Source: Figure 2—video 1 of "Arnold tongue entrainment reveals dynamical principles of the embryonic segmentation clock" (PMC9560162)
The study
The authors culture posterior presomitic mesoderm (PSM) from E10.5 mouse embryos as flat explants ("2D-assays") in a microfluidic chip, give periodic drug pulses, and test how the segmentation clock, the signalling oscillator that times somite formation, responds.

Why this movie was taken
It illustrates the whole-sample readout. After a title card, two explants are shown: top left, yellow frame, CTRL (DMSO pulses); bottom left, cyan frame, DAPT (2 µM pulses; the drug targets Notch signalling). Pulses come every 170 min, each 30 min long. Both express LuVeLu, a destabilised Venus reporter of Notch signalling driven by the Lfng promoter, shown in a purple-to-orange colour scale. The centre of a 2D-assay corresponds to posterior PSM. The graph plots normalised signal over the entire field of view against time (CTRL yellow, DAPT cyan); a grey point on it and a dark square beside the lower panel are not explained. According to the methods, images were taken every 10 min as three z-planes 8 µm apart, maximum-projected for the timeseries. Clock in hh:mm; scale bar 100 µm.

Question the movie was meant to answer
How does LuVeLu signal change over space and time in each explant, and does its timing differ between DMSO and DAPT pulses?

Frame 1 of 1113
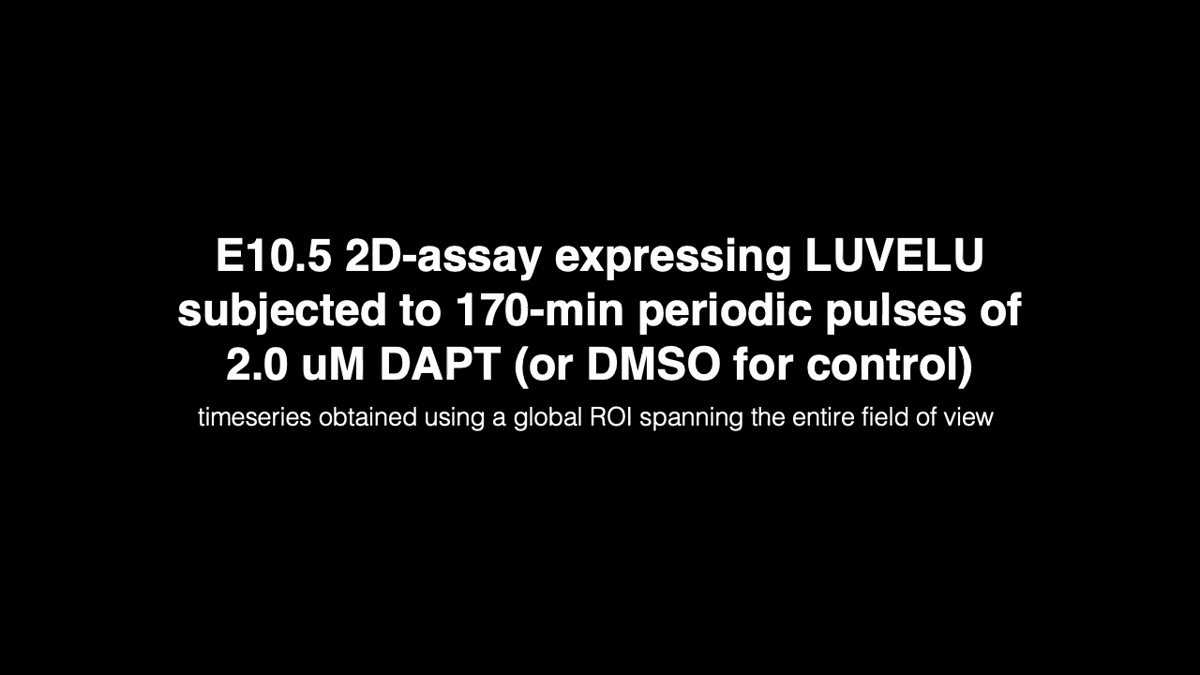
The system is the mouse segmentation clock: posterior presomitic mesoderm cells from an E10.5 tail, each running a genetic oscillator and coupled to its neighbours through Notch. In other work, a Delta ligand on one cell triggers cleavage of Notch on the next; γ-secretase frees the intracellular domain, which switches on targets such as Hes7 and Lfng. Hes7 protein then represses its own gene and Lfng, and rapid turnover of the products lets the cycle restart, roughly every 2 to 2.5 hours in mouse. Cells slow as they move toward differentiation, so phase differences build up and activity sweeps as waves from posterior to anterior, which in a flat explant means from centre to periphery. LuVeLu reads out the Lfng promoter, and because its Venus is destabilised, the signal can fall as well as rise within each cycle.

DAPT blocks γ-secretase, so each 30-minute pulse should briefly cut Notch input. Repeating it every 170 minutes, probably slower than the tissue's own rhythm, asks whether the clock shifts its timing to follow, with DMSO controlling for the pulsing itself.

The opening frame is only the title card, stating these conditions and a whole-field measurement. It shows no tissue, so the explants' starting phase and pattern are still unknown.

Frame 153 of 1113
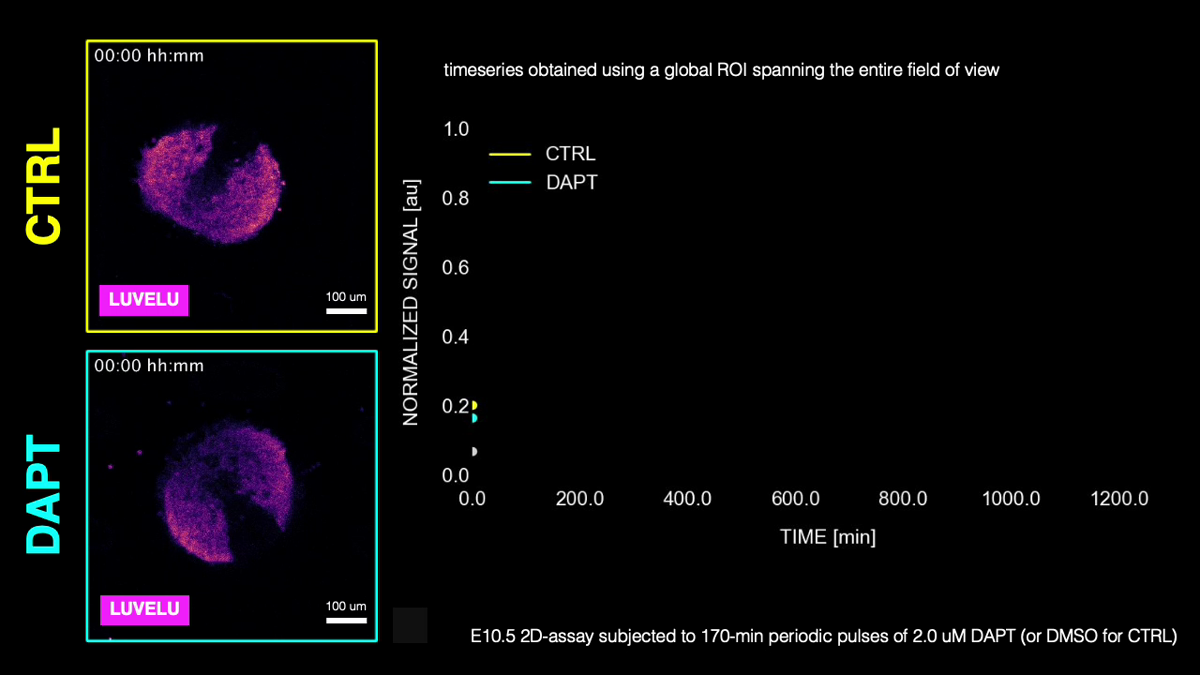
At time zero, LuVeLu already marks out the tissue's layout, but it does not yet show the clock's phase. In both explants the reporter fills two flanks that join at one end, and its level rises only modestly from the inner flank to the outer edge, more so in DAPT. More anterior-like outer cells may simply express more, or may be at another point in the cycle; one time point cannot separate level from phase or show whether any cell is rising or falling.

A dark gap runs from the centre to the opposite edge between the flanks. In the study's brightfield movie of similar explants, the tissue starts as a solid disc, so the gap is probably tissue that does not express Lfng, such as neural or other axial tissue carried along with the tail piece, with left and right PSM on either side. If it stays dark through later cycles, it is not simply a trough of the oscillation.

Whole-field signal starts low and similar, about 0.20 in the control and 0.17 in DAPT. Matching levels do not establish matching phases, and no drug effect can be judged yet.

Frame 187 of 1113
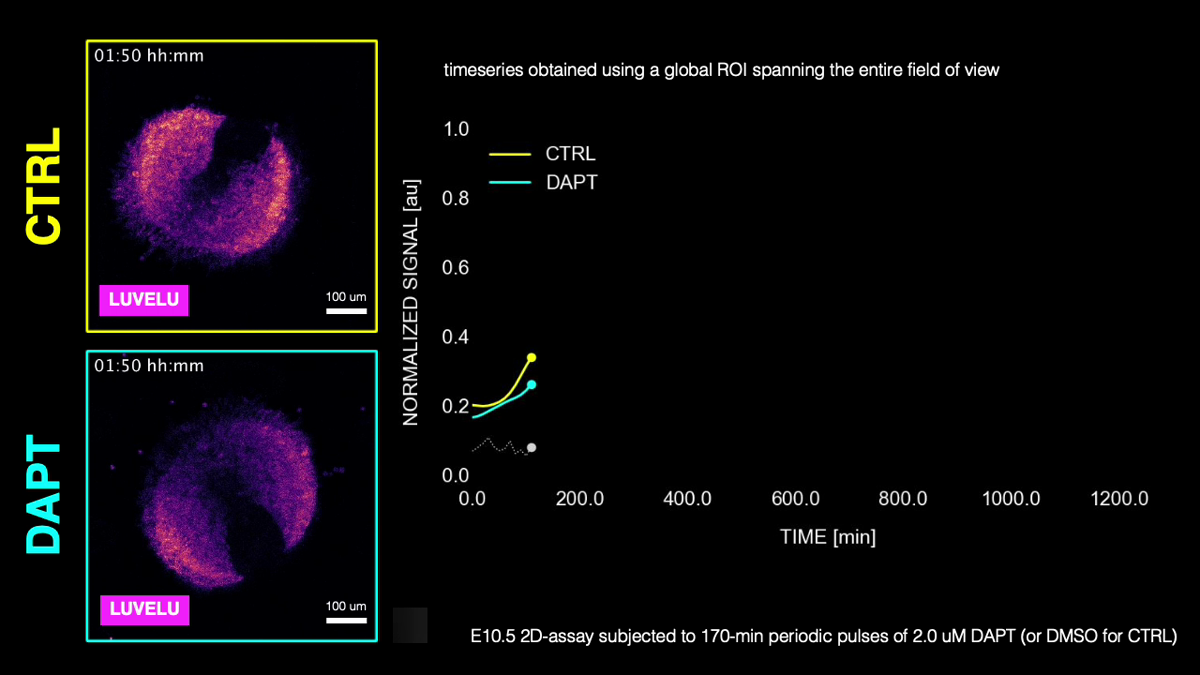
Both clocks are cycling, and they are out of step before any pulse is marked. In the control, LuVeLu within the flanks fades for about 50 minutes and then rebrightens, most strongly in a broad arc toward the periphery. The dim centre rises with the flanks, no more than about 15 minutes ahead, so the tissue is close to synchronous and the dim centre reflects a lower reporter level, not a different phase. This fits renewed Lfng transcription outpacing Venus turnover.

In the DAPT explant, the flanks brighten slightly until about 40 minutes, fade until about 90 and are only now recovering, roughly 40 minutes behind the control. Weaker Notch input is therefore not needed to explain the difference; the explants probably began at different phases.

Both explants also flatten and widen, from about 0.08 to 0.13–0.14 mm², probably as cells adhere and crawl outward. Spreading hides the control's early fade in the whole-field trace, which stays level before climbing to 0.34, and accounts for most of the DAPT explant's steady rise to 0.26. The outermost control cells form a dim fringe, perhaps because they are thin or have left the oscillating state. The gap stays dark, favouring non-expressing tissue.

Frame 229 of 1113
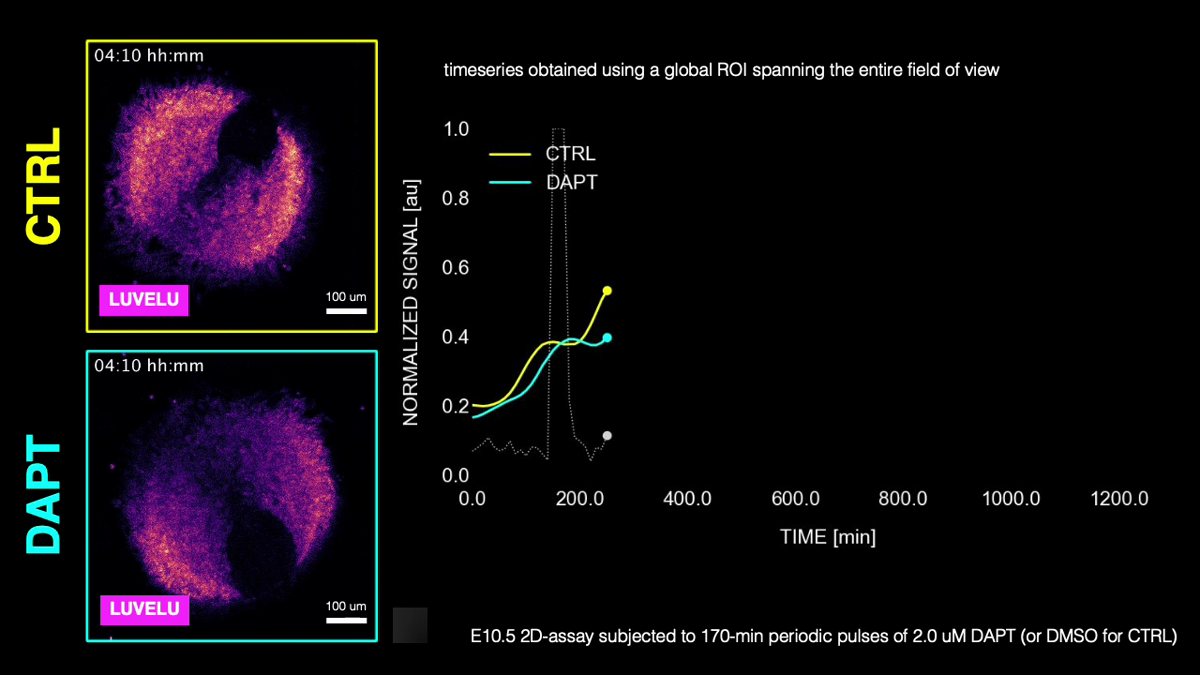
Both clocks have now passed a Lfng-active phase, with the DAPT explant lagging. Control LuVeLu peaks near 150 minutes, eases slightly as the arc dims, then climbs again to 0.53 as the periphery rebrightens. Its two upswings start roughly 150 minutes apart, consistent with a mouse clock cycle. The DAPT explant brightens peripherally, peaks near 185 minutes, fades locally and is only beginning to recover at 0.40. Within the control's flanks the fade is clearer, about 15 to 20 per cent, and nearly simultaneous from centre to edge, so the whole-field dips look shallow mainly because continued spreading adds signal, not because cells are far out of phase.

The grey trace jumps to maximum from about 150 to 175 minutes while the square turns white, so both probably mark the pulse. If so, and if no pulse preceded imaging, the lag of 35–40 minutes began before drug arrived, making starting phase its best explanation.

LuVeLu keeps rising during the DAPT pulse, as reporter maturation and turnover delay the readout. Its later fall could be drug action or the normal cycle; one pulse cannot separate them.

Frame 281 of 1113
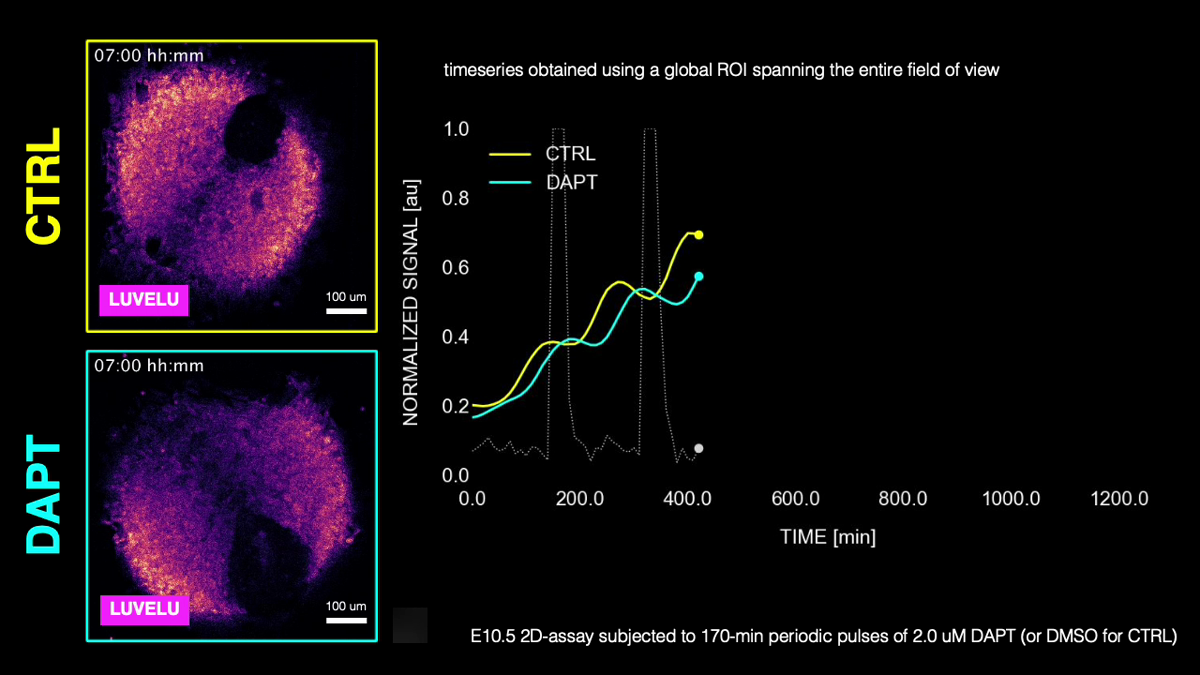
Both clocks complete another Lfng cycle, with the DAPT explant still behind. Control LuVeLu peaks near 275 minutes, falls to a trough around 330, then reaches about 0.70 near 405. The DAPT explant peaks near 315, dims at its periphery until about 380 and is rising again at 0.58. This repeated local fading and rebrightening, mostly without a shrinking tissue area, shows that reporter turnover, not just spreading, shapes the signal.

The second pulse marker, around 320 to 345 minutes, supports a 170-minute pulse schedule. It falls near the control's trough, whereas the first fell near a peak, as expected if DMSO does not hold its rhythm. The DAPT peak came after the first pulse began but just before the second, so stable locking is not yet evident.

The lag grows from roughly 35–40 minutes at the peaks to 50 at the latest troughs. DAPT may be delaying the next Lfng rise, but a difference this small, between two explants, is only a hint.

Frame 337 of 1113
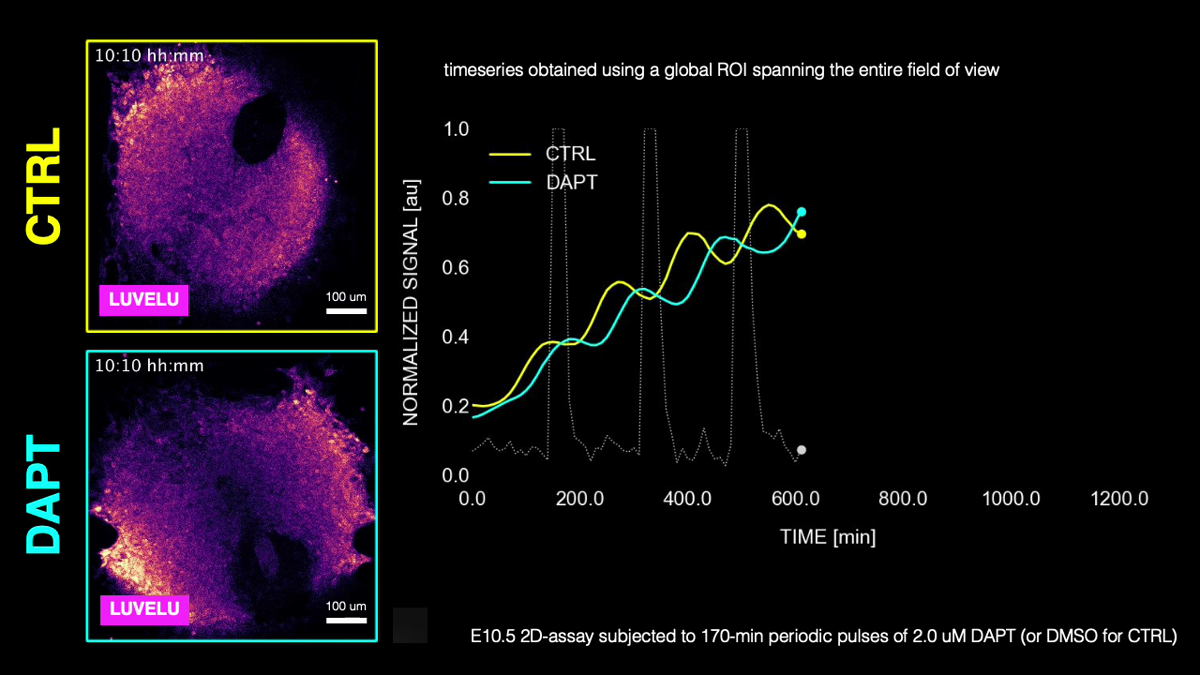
The two clocks are now almost in antiphase, because the DAPT explant's cycle is lengthening while the control's is not. Control LuVeLu falls to a trough near 475 minutes, peaks near 555 and is falling again, while DAPT peaks near 470, bottoms near 545 and climbs to 0.76 as its peripheral cells rebrighten. The lag has grown to 65–70 minutes, strengthening the earlier hint that DAPT pulses slow the cycle: its last two trough-to-trough intervals are about 150 and 165 minutes, against about 145 in the control.

The third pulse runs near 490–515 minutes. DAPT troughs come about 75, 60 and 55 minutes after successive pulse onsets, shifting less each time, while control troughs keep sliding earlier and now precede the pulse. That would fit entrainment, perhaps because each loss of Notch input postpones the next Lfng rise. But the rising baseline pulls whole-field troughs earlier, and a cycle that is still changing has not locked, so more cycles are needed.

The DAPT explant keeps spreading, its margin curving inward at fixed places on opposite sides, probably around the chip's pillars, which the study's brightfield movie shows beside similar explants. A faint island within its gap suggests some expressing tissue there, not simply an empty hole.

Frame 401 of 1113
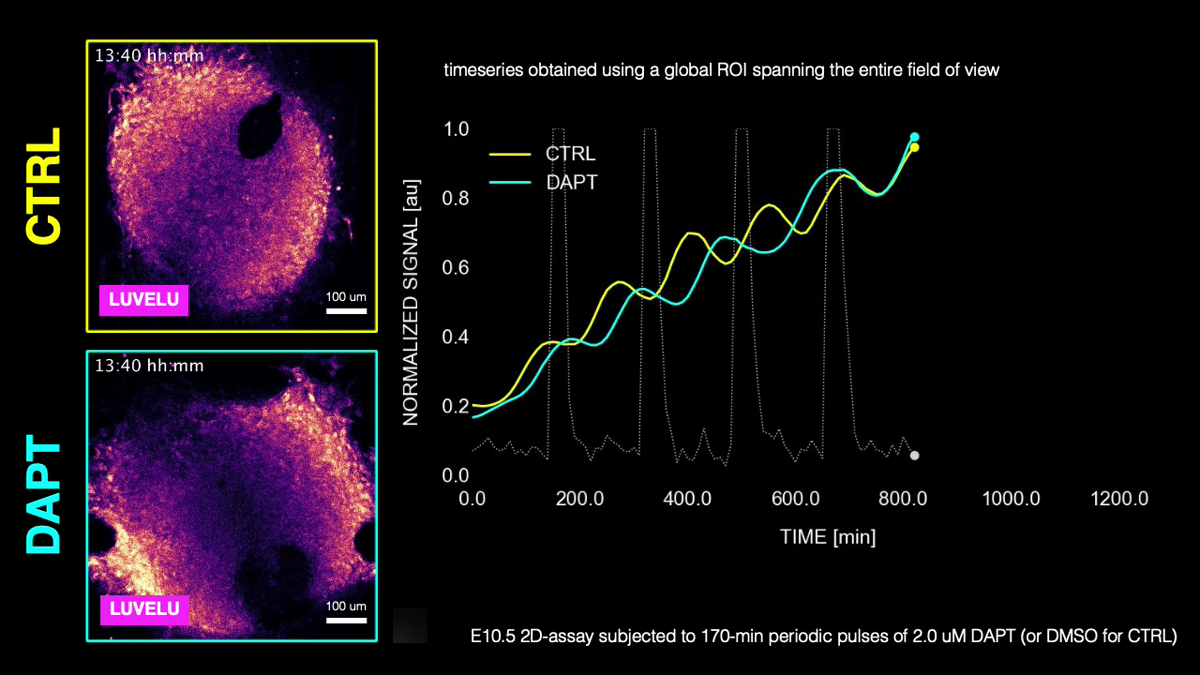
The two clocks now rise and fall almost together, but only because the DAPT explant has fallen about a full cycle behind. Control LuVeLu bottoms near 610 minutes, peaks near 690, bottoms near 750 and climbs to 0.94, keeping its roughly 140-minute rhythm. DAPT makes just one slow cycle, from a broad peak near 680 to a trough near 750, then reaches 0.97.

The fourth pulse, near 660–685 minutes, arrives close to the DAPT peak, and the trough follows about 90 minutes after its onset. The latest cycle measures about 205 minutes between whole-field troughs, or about 195 once the rising baseline is allowed for, so locking is not yet settled. DAPT's last three trough-to-trough cycles average about 175 minutes, near the 170-minute schedule, so following with variation remains plausible.

In the control, a broad bright band narrows to the outer rim before fading while an inner band is already brightening, and the rim now trails the centre by about 40 minutes. That fits outward phase waves, produced by timing offsets between cells and not by cells moving. The DAPT flanks brighten much closer to together, within about 10 minutes of the centre, so a comparable wave is not evident there.

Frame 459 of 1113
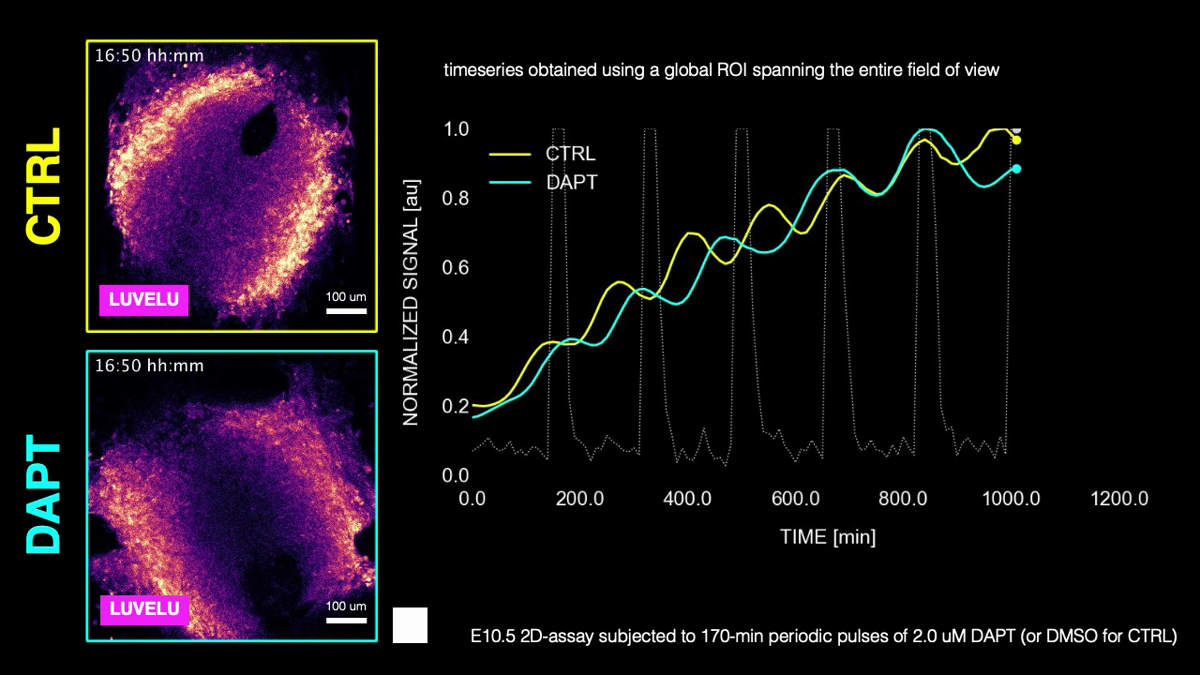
The brief synchrony breaks because the two clocks run at different periods, supporting the earlier view that DAPT had only slipped about a cycle behind. Both peak near 840–845 minutes, but control LuVeLu bottoms near 900 and peaks again near 980, keeping a rhythm close to 140 minutes. DAPT keeps falling until about 950 and has recovered only to 0.89.

The fifth pulse, near 830–855 minutes, again meets a DAPT peak. Its last two whole-field peaks follow pulse onset by about 15 minutes and lie roughly 170 minutes apart, as following would predict, yet the pulse-to-trough delay grows to about 120 minutes. The underlying rise is levelling off, which pulls pooled peaks earlier and pushes troughs later. In the dim centre, where that trend is small, the peaks lie about 180 minutes apart, so DAPT's clock is clearly slower than the control's but may still be drifting slightly later against the pulses. The sixth pulse is now starting.

In the control, the outer band fades after the inner tissue has begun to rebrighten, an outward phase wave in which the rim trails the centre by 40 minutes or more. DAPT keeps the same centre-first order, but its flanks trail by only 10–20 minutes. Its waves are therefore shallow, and Notch cycling is probably retimed, not abolished.

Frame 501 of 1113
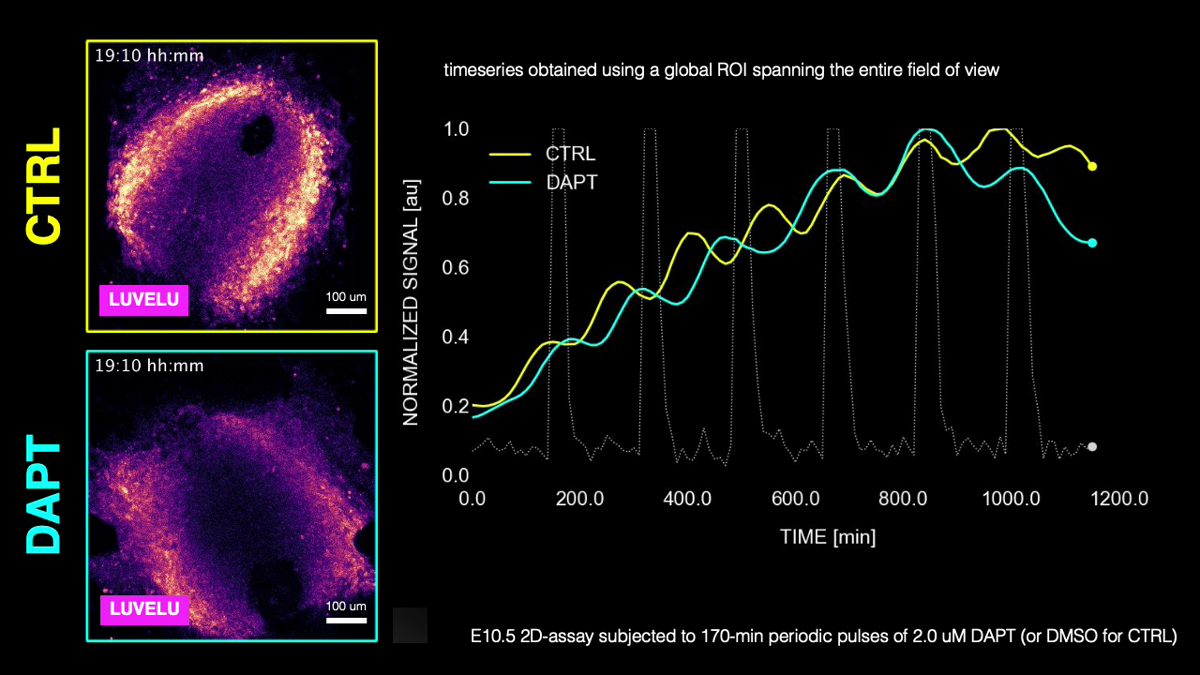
The DAPT explant's clock meets its sixth pulse near a peak again, while the control has slid past. DAPT LuVeLu peaks near 1015 minutes, about 15 minutes after pulse onset, giving three successive whole-field peaks roughly 170 minutes apart. Allowing for the now falling baseline, the peak comes nearer 1020–1030, and the last two cycles are closer to 180–190 minutes. So the phase at each pulse is similar but creeps later by about 10–20 minutes, favouring entrainment without showing a tight lock. Control LuVeLu dips near 1050, peaks weakly near 1110 and is falling again, so its rhythm remains faster.

DAPT LuVeLu then drops from 0.89 to 0.67, well below its previous trough, and only now levels off. The loss is mainly in the outer bands, which dim and lie further inward, while the centre, already close to its lowest level, changes little. That favours outer cells leaving the oscillating state over simple bleaching, which should dim all regions; accumulated Notch inhibition may add to it. The control's loss is smaller.

In the control, the outer rim fades, then a broader inner band brightens and sharpens, another outward phase wave. In DAPT, the peripheral bands dim around a dark centre, with no clear new band yet.

